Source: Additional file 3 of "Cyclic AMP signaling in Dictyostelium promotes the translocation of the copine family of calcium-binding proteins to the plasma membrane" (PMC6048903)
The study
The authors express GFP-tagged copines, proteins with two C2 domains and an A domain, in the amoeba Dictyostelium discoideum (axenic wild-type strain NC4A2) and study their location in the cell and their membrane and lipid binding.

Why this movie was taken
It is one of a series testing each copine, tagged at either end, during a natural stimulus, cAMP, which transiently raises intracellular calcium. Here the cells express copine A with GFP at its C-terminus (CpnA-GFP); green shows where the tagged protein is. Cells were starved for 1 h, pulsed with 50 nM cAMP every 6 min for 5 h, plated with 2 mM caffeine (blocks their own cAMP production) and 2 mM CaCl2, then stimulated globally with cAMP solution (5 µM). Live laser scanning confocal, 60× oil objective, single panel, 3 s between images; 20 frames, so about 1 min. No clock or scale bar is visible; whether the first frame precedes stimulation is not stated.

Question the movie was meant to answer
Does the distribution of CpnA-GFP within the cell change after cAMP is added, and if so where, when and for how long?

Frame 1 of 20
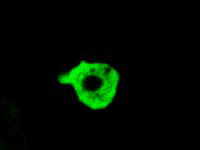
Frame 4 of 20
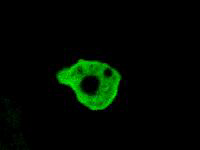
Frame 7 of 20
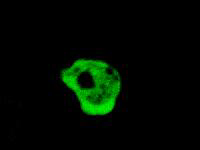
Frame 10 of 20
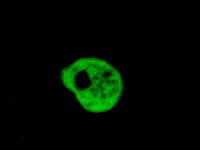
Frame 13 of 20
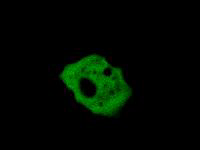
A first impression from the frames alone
Copine A is briefly and unevenly recruited to the cell edge, and the existing protrusion is left out. Seen: a thin, broken rim stands out at frames 4-5, is a faint remnant at frame 6 and is gone by frame 7. It is strongest on the flank opposite the protrusion and absent from the protrusion. Known: C2 domains bind acidic phospholipids when calcium rises, and cAMP raises calcium transiently. Inference: a global stimulus should raise calcium all round the cell, so the asymmetry suggests that the membrane or cortex is already polarised (acidic lipid, actin or myosin II cortex, or local calcium entry) and sets where copine A can bind. The absence at the protrusion could instead come from a sloping edge or from bright organelle-poor cytosol hiding a weak rim.

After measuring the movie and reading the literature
Copine A's brief rim need not skip the protrusion
After a chemical signal, a calcium-binding protein gathers at the edge of one amoeba for two to three frames, as the authors report; the rim looks missing from an old protrusion, but an even rim drawn over that protrusion's brighter inside and softer edge would look nearly the same.

The test the claim most needs, a membrane marker or z-stack, cannot be run, and the substitute I could run came out against it: an even rim would look like this.

When a starved Dictyostelium cell meets cAMP, its calcium rises briefly, and copine A, a calcium-dependent lipid binder, is expected to visit the plasma membrane. In this one cell it does. The edge-to-interior ratio goes from 1.03-1.07 at frames 1-3 to 1.20 and 1.19 at frames 4 and 5, then 1.05 and 1.00. More than half the outline has a rim at frames 4-5; the one GFP control cell never exceeds 0.12 in the 14 frames measured.

The rim looks uneven, strongest on the flank opposite the protrusion. Yet the two edges are about equally bright (196 at the tip and 186 on the flank at frame 5); it is the cytosol behind that differs, 181 against 125. The tip's edge was also softer before the response. I took the cell's own profiles from frames 1-3, scaled them to the later interior brightness, and added a rim of one strength everywhere, tuned to the flank. It predicts a tip contrast of 1-7 grey levels at frame 4, where 0 is seen, and 6-14 at frame 5, where 15 is seen. Without allowing for softness, the tip would be 11-26% short. So exclusion is not needed, and at most a mild deficit is allowed. The data cannot prove a tip rim either: its contrast wanders between -4 and +15 when no rim is present.

Measurements against my reading: thickness does not predict rim strength over the whole outline; at frame 4 the weakest stretch is no higher than before the response; cytosol brightness falls as the rim appears and does not recover, so focus or bleaching also act. I simulated only tip and flank, not the other patches.

Elsewhere, CpnB-GFP and CpnE-GFP show clear transients and CpnC-GFP a weak one; the other copine A movie shows none above GFP. CpnE-GFP is rimmed round its lobes by eye, though blurred lobes score low on my measure.

The paper reports the transient, calls it extremely subtle and often unseen, and shows this cell in Fig. 3; Fig. 4 averages four regions per cell. Calcium peaks near 12 s after uniform cAMP, fitting the timing, but calcium was not measured here. Known back proteins leave the membrane after global cAMP. My reading: ordinary reported recruitment, unevenly visible in one slice (about 82%). Calcium, lipids and cortex as causes are untested.

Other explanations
1. True under-recruitment at the protrusion, from polarised lipid, cortex or calcium (about 12%). For: at frame 4 the tip gains 10 against 29, and implied strength is 0.74-0.98. Against: implied strength is 0.83-1.22 at frame 5; one cell, one slice, no membrane marker. Complete exclusion is less likely still. 
2. Soluble-protein edge effect, focus or display artefact makes the rim itself (about 4%). For: cytosol median drops from 178 to 146 between frames 3 and 4 and does not recover when the rim fades, so focus, bleaching or scaling also act; the edge sharpens at the same time; the other copine A movie shows no rim. Against: GFP shows none on the same measure; no clipping at frames 4-6. 
3. Contraction or blebbing shaping the edge (about 2%). Blebs appear at frame 6 as the rim is already fading.

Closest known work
Nearest: PMC6048903 (source, opened): same transient, same cell in Fig. 3; left over is only the visible unevenness, which an even rim can explain at the protrusion. PMC1327671 (opened): GFP-CpnA goes to the membrane for about 1-10 s in a few starved cells, but no change on added cAMP; asymmetry not described in passages read. PMC6679068 (opened in part): CpnA binds F-actin with calcium; cells lacking it have polarity defects; protrusion exclusion not found in passages read. PMC13696953 (opened): uniform cAMP gives a calcium peak at about 12 s needing external calcium and IplA; matches timing, cell-wide measure. PMC12824319 (opened): in giant cells calcium signals start at one end and travel; no copines, not uniform stimulation. PMC8855053 (opened): back protein Teep1 avoids protrusions but leaves the membrane within 5-10 s of global cAMP, opposite to CpnA.

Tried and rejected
Sectors by angle were confounded by vacuoles and the concave outline. A first script failed on an empty sector. 'Lower left' (3-12 points) was not used. Outside haze against rim excess: -0.63 at frame 4 but -0.21 at frame 5, and similar values without a rim, so not used. Thickness against rim excess: about 0 in this cell; 0.16-0.49 in CpnE frames 5-8 and 0.57-0.64 in CpnC frames 11-12, but 0.43 in CpnC frame 1 and 0.24 in CpnE frame 2, so mostly shape and blur. In CpnE the median rim excess is negative (-0.17 to -0.40, frames 5-9) though the rim is obvious, because the contour sits outside hazy edges; its best windows reach 0.99-1.57. So the measure can miss a rim at soft edges, and the GFP-CpnA negative (edges 2.75-3.0 px wide) is weak. CpnC's median rises only to 0.04-0.06, against 0.03 earlier: weak. Not possible here: membrane marker, z-stack, calcium or lipid reporters, iplA-null cells.

